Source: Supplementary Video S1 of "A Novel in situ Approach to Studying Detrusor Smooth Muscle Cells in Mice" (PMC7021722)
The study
The authors cut small pieces of detrusor (bladder wall muscle) from adult female NMRI mice, remove the urothelium and connective tissue, load the living tissue with a calcium dye and image individual smooth muscle cells (SMCs) by confocal microscopy while applying carbamylcholine (CCh), a drug that activates acetylcholine receptors.

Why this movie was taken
It is the example recording of SMC calcium dynamics during stimulation with 25 µM CCh. The dye is very probably Fluo-4 (the paper's main dye; the movie legend does not name it), brighter when calcium rises; cells also take up dye to different levels. Single panel, pseudocoloured with the "fire" scale: black is low signal, white is high. SMCs appear as elongated spindle-like structures. The tissue is perfused at 37 °C. About 200 frames cover 200 s (one per second), played at 5 frames per second. No scale bar or clock is visible in the supplied frames, and when CCh reaches the tissue is not stated.

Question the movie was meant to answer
Does the calcium signal in individual SMCs change during CCh stimulation, and if so, where, when and in what pattern?

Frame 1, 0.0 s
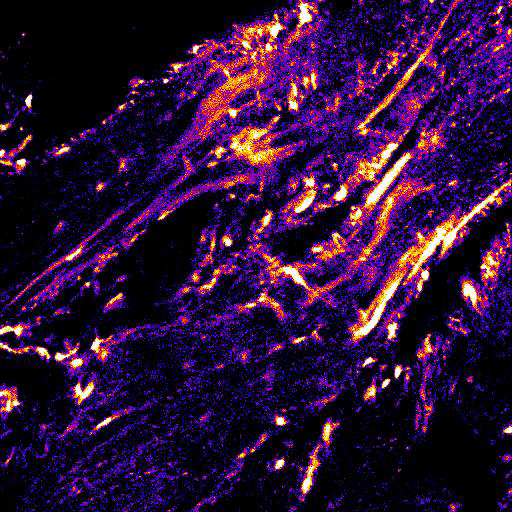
The detrusor is the muscle that empties the bladder, and its working units are long, thin smooth muscle cells packed in bundles running in different directions within a loose matrix. In other work, acetylcholine from parasympathetic nerves acts on their muscarinic receptors: M3 receptors couple through Gq to IP3 and calcium release from the sarcoplasmic reticulum, while depolarisation opens L-type channels and admits calcium from outside. Calcium–calmodulin then activates myosin light-chain kinase and the cell shortens; pumps and exchangers afterwards clear the calcium. CCh mimics acetylcholine but resists cholinesterase, so its drive persists, and the experiment asks how each cell's calcium answers.

Here the tissue is very uneven. A few spindle-shaped cells, lying along the bundle axis, give strong dye signal along much of their length, while most of the parallel fibres around them are dim, and dark clefts separate the bundles. Small, rounded or branching bright bodies between bundles are probably interstitial cells, damaged cells or cut muscle cell profiles. A single-wavelength dye cannot tell high calcium from heavy loading in one frame, so the bright cells may be active, overloaded or injured. Whether CCh has arrived is unknown; this frame serves only as each cell's own reference.

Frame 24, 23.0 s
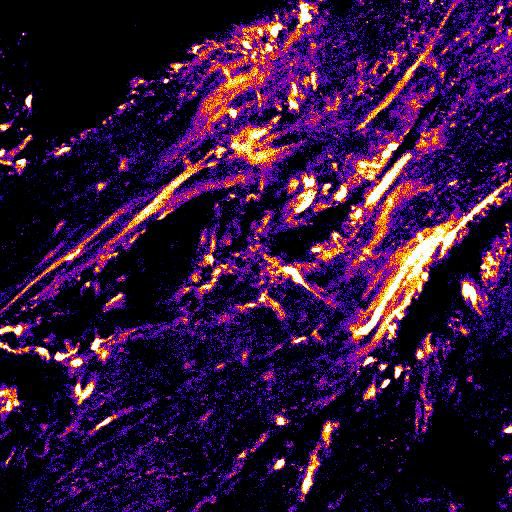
Individual muscle cells are now firing brief calcium transients, each on its own schedule. An outer cell of the brightest bundle, facing the cleft, is the busiest, with about eight transients in 23 s, most of them gone by the next frame. The oblique cell near the branching body fires at 0–1, 4, 10, 14 and 20 s. The spindle cell beside the upper cleft fires only at 8, 19 and 23 s. The brightest bundle's inner side rises at 5 s and again from 22 s.

Rises that span a cell and end within a second probably reflect action potentials opening L-type channels, amplified by store release, though IP3-driven release could contribute. In other mouse detrusor tissue, cells fired about once a minute unstimulated and about 12 times a minute in 25 µM CCh (PMC13506759), so CCh is probably already driving the fastest cells, although its arrival is unmarked.

Bodies in the matrix change more slowly and without moving: one fades over about 10 s, another lights at 13 s and stays bright for many seconds, and a rounded body climbs from about 15 s. These are probably slow calcium transients in interstitial cells. The brightest spindles barely change, although saturation could hide rises there.

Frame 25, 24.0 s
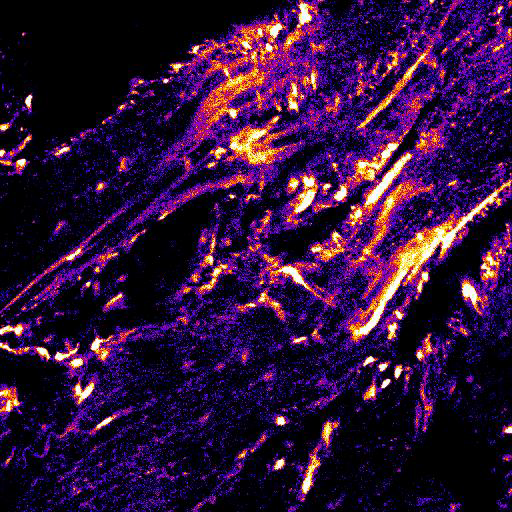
The spindle cell beside the upper cleft has ended its calcium transient: bright along most of its length at 23 s, it is close to the surrounding tissue's level one second later. The curved cell pressed against it stays lit, perhaps slightly brighter, and small bright bodies at its upper end hold their places, so a calcium fall explains this better than a focus shift, although a slight movement of this one cell cannot be excluded.

So fast a loss along the cell suggests that calcium entry or release stopped while SERCA, the plasma-membrane calcium pump and sodium–calcium exchange cleared the cytosol; in detrusor, BK potassium channels and L-type inactivation help end the action potential.

In the brightest bundle, the outer, cleft-facing cell also drops, but the inner side stays high, so its calcium outlasts its neighbour's. The rounded body in the matrix also stays bright, on its much slower course. One frame per second cannot show whether the two falls share a trigger, but the neighbours' persistence argues against tissue-wide synchrony.

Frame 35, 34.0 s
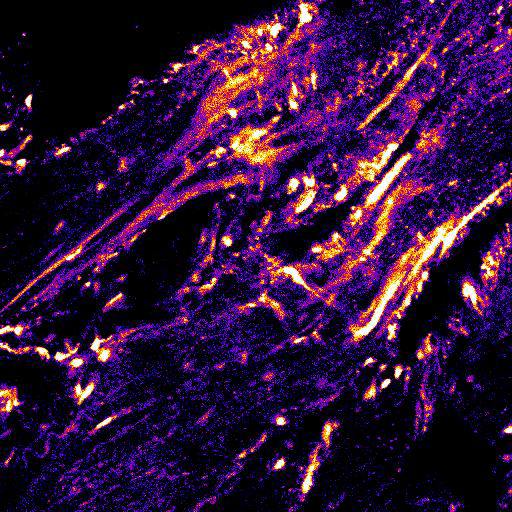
Individual muscle cells keep firing repeated, out-of-step calcium transients, with no common rise across the tissue. The oblique cell near the branching body is lit at 27 s, dark at 28 s, lit at 29–30 s, dark at 31–33 s and lit at 34 s, so it recovers and fires again within one to four seconds. A cell at the tissue margin now joins in with separate transients at 26, 28 and 31 s. The spindle cell beside the upper cleft is also raised again at 34 s, which supports a real calcium fall at 24 s rather than loss of focus.

In the brightest bundle, the inner side fades after 24 s, while the outer, cleft-facing cell fires at 25, 29 and 34 s. Such independence suggests weak electrical coupling, though shared triggers could be missed at this sampling. Repetition probably reflects recurring action potentials, with stores refilled by SERCA; IP3-driven oscillations remain possible.

A small body in the matrix that stayed dimly visible lights up within about two seconds at 31 s and holds its signal, and its neighbours neither move nor change. This is probably a slow calcium transient in an interstitial cell, which outlasts any muscle transient here.

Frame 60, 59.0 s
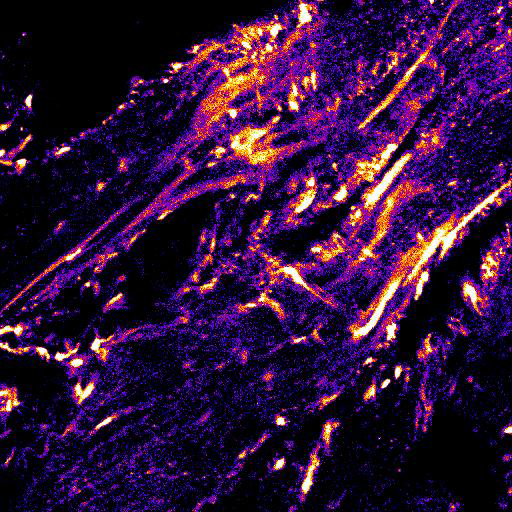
The muscle cells are still firing separate, out-of-step calcium transients. The inner side of the brightest bundle is raised from 42 to 47 s, is lower at 51 s, rises sharply at 54 s and is down by 59 s. The spindle cell beside the upper cleft fires at 43 and 52 s, and the margin cell at 40, 46 and 55 s. At 35 s the curved cell beside the spindle and a strand farther along the upper bundle, beyond the bright cluster, light up together, which may be a first hint of local coupling. Separate rises seconds apart fit renewed bursts of calcium entry or store release followed by clearance, probably under continuing muscarinic drive, though the arrival of CCh still cannot be dated.

The oblique cell near the branching body has not paused: after 34 and 38 s it fires at 50, 53 and 58 s.

The matrix runs on a slower clock. The small body holds its signal to about 40 s, then fades over eight seconds or so, and the rounded body fades between about 44 and 54 s. Both keep their place and outline, so slow calcium clearance in interstitial cells is more likely than tissue sliding through focus.

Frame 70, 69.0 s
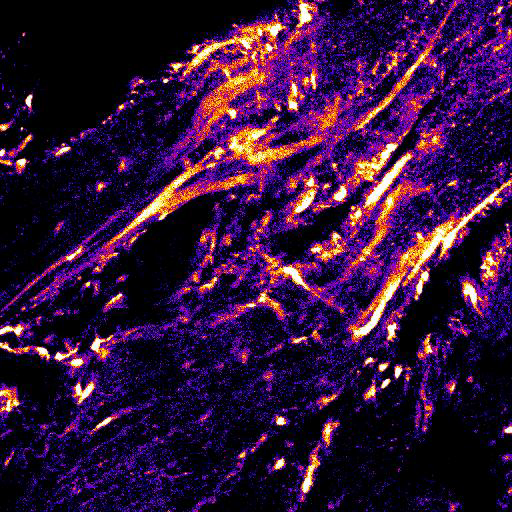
Several muscle cells in the upper bundle now raise calcium almost together, the broadest local grouping so far among mostly out-of-step transients. At 68–69 s the spindle cell beside the upper cleft brightens along much of its length, its curved neighbour rises more modestly, and the strand beyond the bright cluster lights up toward the lower end of a long, thin cell. The curved cell and the strand also rose together at 35 s. The margin cell, which fired at 61, 63 and 65 s, is bright again at 69 s.

This grouping suggests that an action potential spread through gap junctions along the bundle, or that a shared trigger reached these cells; one frame per second gives no order or direction. Weak coupling, suggested earlier, may therefore vary locally. The margin cell has been firing so often that its part may be coincidence.

The brightest bundle is out of phase: its outer cell fires at 62, 65 and 68 s and is down at 69 s. The small body in the matrix, dim since about 48 s, begins to brighten at 69 s. It does not move, so a second slow calcium transient, probably in an interstitial cell, is starting there.

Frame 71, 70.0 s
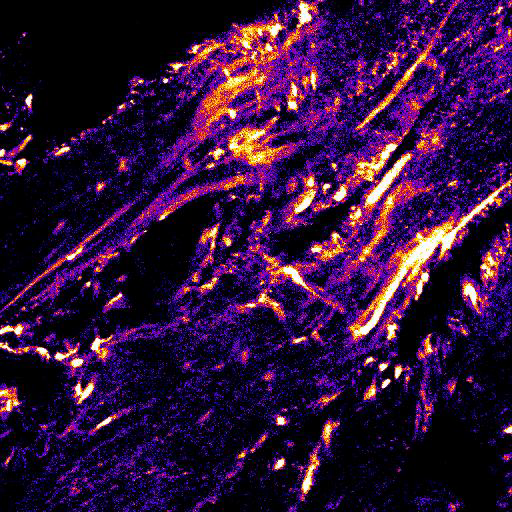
The upper bundle's grouped calcium rise has ended almost as abruptly as it appeared. Between 69 and 70 s, the spindle cell beside the upper cleft and the strand beyond the bright cluster return to about their resting levels, and the margin cell loses most of its rise. The small bright bodies among them stay put, which favours falling calcium over a focus shift. Such closely matched falls fit a shared brief trigger, probably an action potential passing between coupled cells, although coincidence remains possible.

The curved cell pressed against the spindle falls only partly, so it either clears calcium more slowly or keeps receiving it.

In the brightest bundle, the inner side rises strongly along its length, again out of phase with the upper bundle. Bundles therefore seem to fire independently, rather than following one tissue-wide signal.

In the matrix, the small body is now bright, and a branched cell beside it lights up in place. Their rise within two or three seconds, without displacement of nearby structures, suggests calcium transients in interstitial cells. They begin as the muscle rise ends, but one such coincidence does not show that one drives the other.

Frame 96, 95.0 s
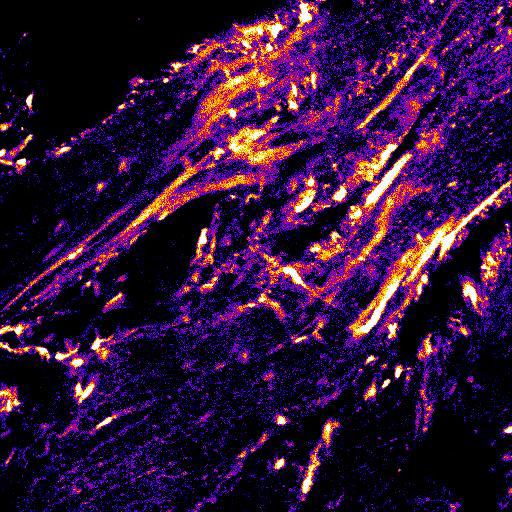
The muscle cells fire more often, still as recurrent transients with no sign of settling into one sustained rise. The spindle cell beside the upper cleft, which fired only three times in the first 25 s, now fires about eight times in 25 s: at 72, 75, 78, 80, 83, 86, 92 and 95 s. Its curved neighbour rises at 80, 83, 92 and 95 s, but the strand beyond the bright cluster joins clearly only at 92 s. This recruitment fits growing muscarinic drive, though spontaneous variation is not excluded.

The oblique cell near the branching body keeps firing, at 71, 78, 81, 91 and 95 s. The outer cell of the brightest bundle, seen at its lower end, fires at 72, 75, 78, 88, 91 and 94 s. Two overlaps between such frequent rhythms are what chance would give. The bundle's inner side is high from 70 to 74 s and again at 89–92 s.

In the matrix, the branched cell fades by about 81 s and the small body by about 87 s. A separate elongated cell beside them then lights by 91 s and stays lit. Each brightens and fades in its own fixed place, so these look like slow, unsynchronised interstitial calcium transients.

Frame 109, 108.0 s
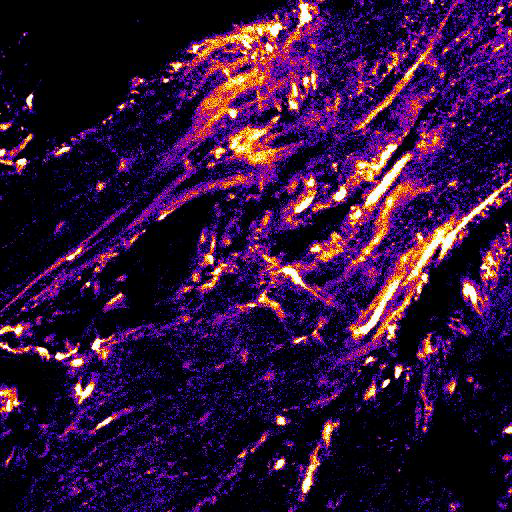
The muscle cells keep firing brief calcium transients on separate clocks. The far end of the oblique cell, lit at 95 s, fires again at 98, 103 and 106 s and is dark at 108 s. The lower end of the brightest bundle's outer cell lights at 97, 104 and 107 s instead, when the oblique cell is fading or dark, so the two overlaps at 78 and 91 s are not a fixed link. Because the oblique strand's upper part stays lit throughout, it may hold two cells, or dye and calcium may be uneven along one.

The spindle cell beside the upper cleft clears by 97 s and then shows only small rises, after its busy run up to 95 s, while its curved neighbour settles slowly. The margin cell takes over, firing at 97, 102 and 105 s and rising again at 108 s. Muscarinic drive, if present, is probably being turned into bursts set by each cell's own excitability and store refilling.

In the matrix, the elongated cell lit at 91 s fades by about 105 s, while a body just below it lights from 97 s and is still bright at 108 s. Both stay in place, as slow interstitial calcium transients would.

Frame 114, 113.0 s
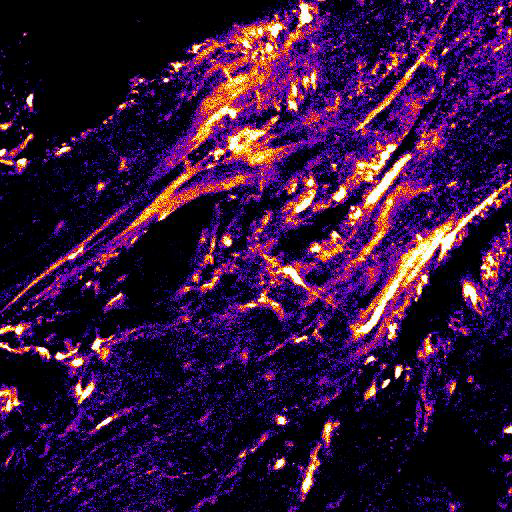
The spindle cell beside the upper cleft fires two calcium transients four seconds apart: one at 109 s that has largely cleared by 110 s, and a stronger one at 113 s after two quiet frames. Such rapid recovery suits repeated action potentials with fast clearance, although oscillating store release remains possible.

Its partners differ between the two. At 109 s the margin cell is bright with it. At 113 s the margin cell is quiet, and the broad cell of the upper bundle and the curved neighbour rise instead. The strand beyond the bright cluster, which joined at 69 s, stays low on both occasions and shows only a small rise at 112 s, while the spindle is quiet. Coupling here is therefore probably conditional, with spread failing when a neighbour is refractory or under-driven, though chance overlap of frequent rhythms is not excluded.

The inner side of the brightest bundle rises at 110 s and again at 113 s, only partly in step with the spindle.

The small matrix body lights up between 109 and 111 s and persists, about 40 s after its rise at 70 s and 80 s after the one at 31 s. So regular a return in one fixed place points to a slow calcium oscillation, probably in an interstitial cell.

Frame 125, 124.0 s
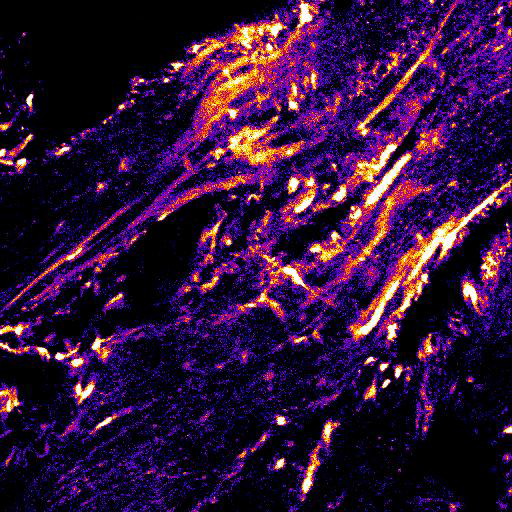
The muscle cells still fire separately, and the upper bundle shows how changeable their partners are. The spindle cell beside the upper cleft clears by 115 s, fires at 117 s, is down at 118 s, then shows two smaller rises at 120 and 122 s that have faded by 124 s. The curved cell and the strand beyond the bright cluster rise together at 115 s, when the spindle is quiet, and again at 122 s, when the spindle rises with them; neither joins it at 117 s. The curved cell and the strand therefore look like the steadier partners, probably electrically coupled, with the spindle an occasional third. The smaller rises could be weaker store release or transients caught during clearance. The margin cell fires at 114, 117 and 120 s.

In the brightest bundle, the inner side peaks at 118 s and is low at 124 s, when the outer cell is lit, another alternation between neighbours.

In the matrix, the rounded body climbs to a second bright plateau by about 119 s. The branched cell lights abruptly at 124 s while the small body slowly declines. Neither is displaced, so they are probably two interstitial cells, each with its own slow calcium transient.

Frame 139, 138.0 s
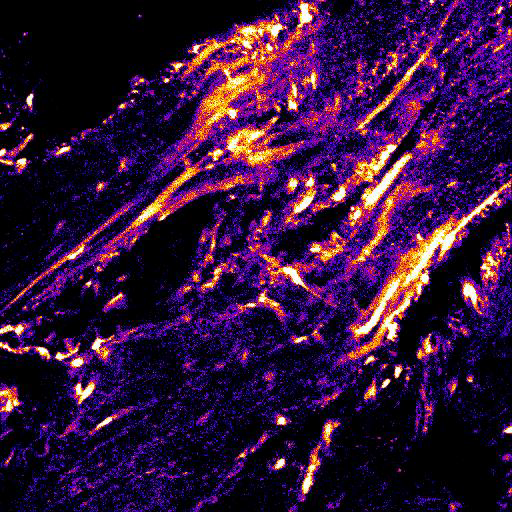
The muscle cells keep firing recurrent transients. The spindle cell beside the upper cleft is lit at 129–130 s, back near its surroundings at 131 s, very bright at 134 s and bright again at 138 s, so it still clears calcium and recovers late in the recording.

The outer cell of the brightest bundle, seen at its lower end, fires at 125, 127 and 129 s, is low at 133 s, then fires at 136 and 138 s with a dark frame between. It overlaps with the spindle at 129 and 138 s but misses its strong transient at 134 s, so chance overlap or a shared drive fits better than one tight action potential. The same bundle's inner side behaves differently: it holds a raised level from 127 to 131 s, falls by 132 s and is still low at 138 s. A broad cell in the upper bundle fires at 136 s, before the spindle, and again at 138 s.

In the matrix, the small body is back to its dim level by about 128 s and the branched cell by about 132 s, each without moving, while the rounded body is only beginning to decline. Such different time courses suggest separate slow calcium transients, probably in interstitial cells, rather than one deformation carrying them all through focus.

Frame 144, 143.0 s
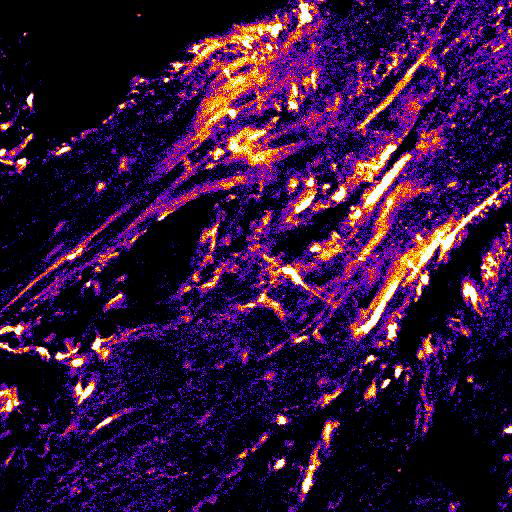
The muscle cells are still firing briefly and separately. The outer cell of the brightest bundle is lit at 138 and 139 s; its lower end is largely lost at 140 s, lit again at 142 s and gone at 143 s. The oblique cell near the branching body shows only faint changes in these frames, weakly up at 143 s, so its apparent opposition to the outer cell is too slight to count as alternation. Because both appeared together at 78 and 91 s, fixed antiphase is unlikely in any case.

The spindle cell beside the upper cleft clears by 139 s, rises again at 140 s and more weakly at 142 s, and is low at 143 s. Its partner at 140 s is the broad cell of the upper bundle, which fires strongly; the strand beyond the bright cluster peaked one frame earlier, at 139 s, as did the margin cell, while the spindle was quiet. Neighbouring cells are thus being active in quick succession rather than as one. Repeated recovery suggests that excitability and calcium stores are not exhausted.

In the matrix, the branched cell brightens again over 138–142 s without the small body, which supports separate slow calcium transients in individual interstitial cells.

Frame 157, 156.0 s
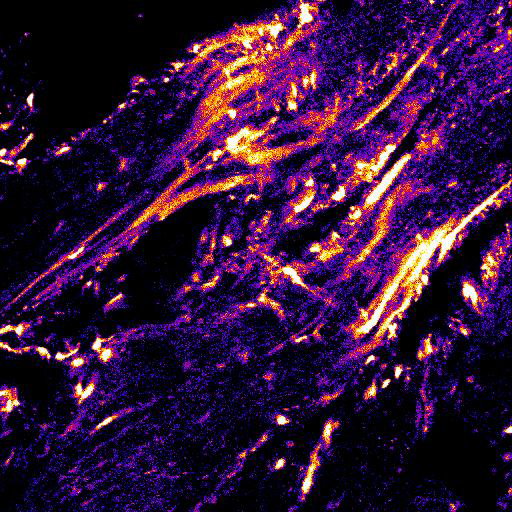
The spindle cell beside the upper cleft fires repeatedly, with transients of unequal size. It is quiet at 145 s, very bright along most of its length at 147 s, low at 150 s, moderately raised at 152 s, low at 154 s and raised again at 156 s. The smaller second rise could reflect partly refilled stores or fewer action potentials, although one frame per second may simply have missed its peak.

Its neighbours also fire in between: the broad cell of the upper bundle at 150 s, while the spindle is quiet, the margin cell at 152–153 s, and the curved cell with the strand beyond the bright cluster at 153 s, as the spindle falls. At 156 s the curved cell and strand rise together again, now with the spindle, and the brightest bundle rises broadly, including its cleft-facing outer cell down to the lower end. High calcium in both bundles together could mean shared drive, but chance overlap of two frequent rhythms is enough.

In the matrix, the branched cell and the rounded body have faded by about 148 s. The small body lights up again at 151–152 s, about 40 s after its last rise and in the same place, as a slow interstitial calcium oscillation would.

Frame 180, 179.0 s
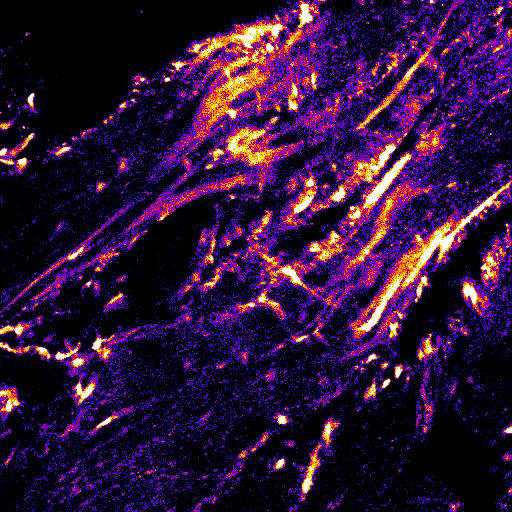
The muscle cells still fire recurrent calcium transients, and both bundles reach high calcium together again before falling back. The spindle cell beside the upper cleft is busy: it fires at 161 s, strongly at 165 s, at 168 s and strongly at 170–171 s, and is near its surroundings by 175 s. At 165 s the curved cell and the strand beyond the bright cluster fire with it while the brightest bundle stays low. At 171 s the reverse holds: the brightest bundle rises broadly and the strand stays quiet. The bundle's inner side stays raised to 173 s, after the spindle has faded. Such changing partners favour shared drive or chance over one action potential crossing both bundles. The margin cell is raised from 177 s, with the spindle quiet at 179 s.

Between transients, the curved cell now rests well above its level in the first 20 s, so its calcium may be creeping up, although slow tissue movement could add to this.

In the matrix, the small body fades gradually to 179 s, more slowly than before. Two other bodies light in place at about 163 and 166 s and are fading by 179 s. Their separate timing again suggests slow interstitial calcium transients.

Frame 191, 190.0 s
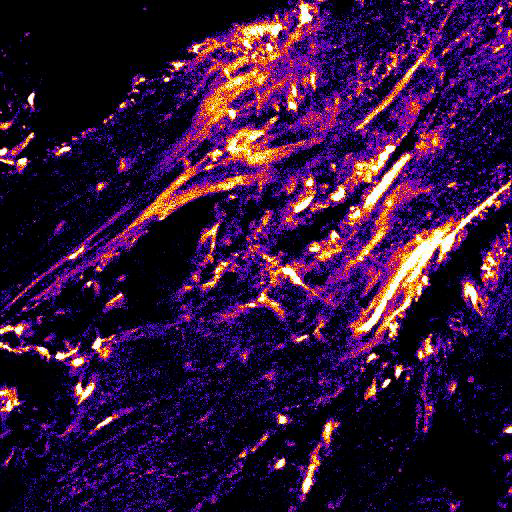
Both bundles raise calcium together again, late in the recording, so the muscle cells are still neither exhausted nor locked into a sustained rise. The spindle cell beside the upper cleft fires at 187 s, is low at 188 s, then is bright along much of its length at 190 s. Its curved neighbour brightens with it, but the strand beyond the bright cluster rises only faintly. At 184 s the curved cell and the strand had risen together without the spindle, so these two remain the more regular pair.

The brightest bundle's outer cell is raised at 186–187 s and its inner side at 187 s; the inner side eases at 188 s and becomes very bright at 190 s, when the outer cell joins. Overlap with the spindle has now been seen at 156, 171, 187 and 190 s. Shared muscarinic drive could produce it, but the spindle also fired at 165 s without the brightest bundle, and two rhythms this frequent will often coincide. The margin cell fires at 182 s and is down at 190 s.

In the matrix, the branched cell lights again at 187–188 s and is already fading at 190 s, without displacement, probably another slow interstitial calcium transient.

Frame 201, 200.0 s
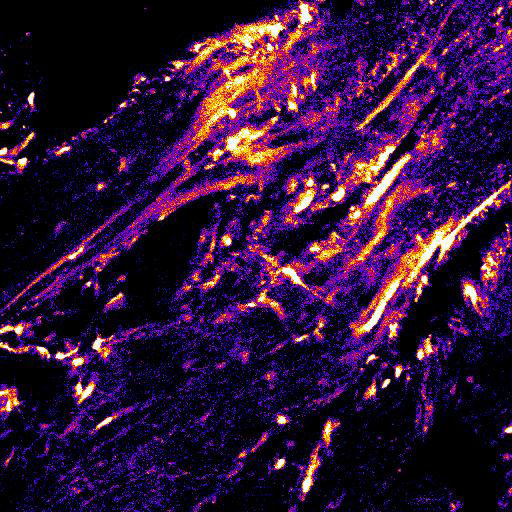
The muscle cells end the recording still cycling between calcium rise and clearance, with the shared rise at 190 s coming apart cell by cell. The spindle cell beside the upper cleft has lost most of its signal by 192 s, fires again at 193 and 197 s and is low at 200 s. The brightest bundle's inner side stays high at 192 s, drops at 193 s, peaks again at 196 s without the spindle and is low from 197 s. These different endings argue against one action potential crossing both bundles. The curved cell and the strand fire together at 195 s, and at 200 s the margin cell and the broad cell of the upper bundle are raised.

In the matrix, the branched cell fades by about 194 s, and the small body lights up again over 197–200 s, its fourth return at intervals of about 40 to 46 s.

Over 200 s, muscle cells therefore show brief, recurrent, mostly asynchronous transients, about 12 a minute in the spindle cell, while probable interstitial cells cycle far more slowly. That muscle rate resembles detrusor in 25 µM CCh elsewhere (about 12 a minute, against about one unstimulated; PMC13506759), but without a marked CCh arrival or untreated control, this movie cannot separate it from spontaneous firing.

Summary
Detrusor muscle cells turn receptor drive and membrane excitation into calcium rises that trigger contraction, then clear the calcium by pumping it out or back into stores. In other work, muscarinic receptors release stored calcium through IP3, while action potentials open L-type channels. Here, individual cells fired brief transients, most seen in only one frame. The spindle cell beside the upper cleft fired about 40 times in 200 s (5 in the first 50 s, then 11 or 12 in each later 50 s). The outer cell of the brightest bundle fired about 50 times, from the first seconds. The inner side of that bundle had fewer, often longer rises, for example at 22–24, 70–74 and 127–131 s.

Most activity was asynchronous. Within the upper bundle, the curved cell and the strand beyond the bright cluster often rose together (35, 69, 92, 115, 156, 165, 184 and 195 s), sometimes with the spindle. The two bundles were high together at times, but no more often than chance predicts.

Small cells in the matrix followed a second, slower rhythm. They lit in place within a few seconds, stayed bright for about 5–25 s and faded; one returned at 31, 70, 111, 152 and 198 s. They are probably interstitial cells.

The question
The movie answers partly. Calcium signal does change in individual muscle cells: the changes are recurrent, extend along much of the cell and usually fall within one or two seconds. They are clearest in the upper bundle (23–24, 69–70, 109–113 and 147 s) and the brightest bundle (22–25, 127–132 and 190–197 s). Landmarks barely move during them, so focus drift is an unlikely cause. The pattern is mostly asynchronous with local grouping, and the upper bundle becomes more active after about 25–50 s. The spindle's overall rate, about 12 a minute, resembles mouse detrusor in 25 µM CCh (about 12 a minute, against about one unstimulated; PMC13506759), so CCh may act from the start. The movie cannot prove this: CCh arrival is unmarked and there is no untreated period. One frame per second hides onset order, and peaks and transients are probably missed.

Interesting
1. Partnerships in the upper bundle are selective. The curved cell and the strand, well separated along the bundle, were high together in 13 frames where shifted traces predict about 4. The spindle and the curved cell shared 18 against about 8, although they touch and some signal may spill over. The spindle and the strand (9 against 7) and the spindle and the brightest bundle's inner side (12 against 10) did not exceed chance. Local electrical coupling is likely for the first pair. Faster imaging and gap-junction blockers would test it.

2. Resting signal in the upper bundle creeps up beneath the transients: the margin, curved and strand cells rise by about 60–70% and the broad cell by about 30%, while the brightest bundle's outer cell, the dim lower muscle and a steady cell elsewhere do not rise. Sustained receptor drive could raise resting calcium. I am fairly sure of the rise in signal, less so of the cause, because the tissue creeps slowly and the display scale is not calibrated. A ratiometric dye, a calcium-insensitive co-label and atropine would test it.

3. The slow matrix cells resemble guinea-pig intramuscular interstitial cells, which fire about 1.5 times a minute for about 10 s, independently of muscle (PMC3541194). Their fixed position argues against contraction pulling them through focus. Identity is my guess; a KIT or vimentin label and atropine would test what they are and whether CCh drives them.

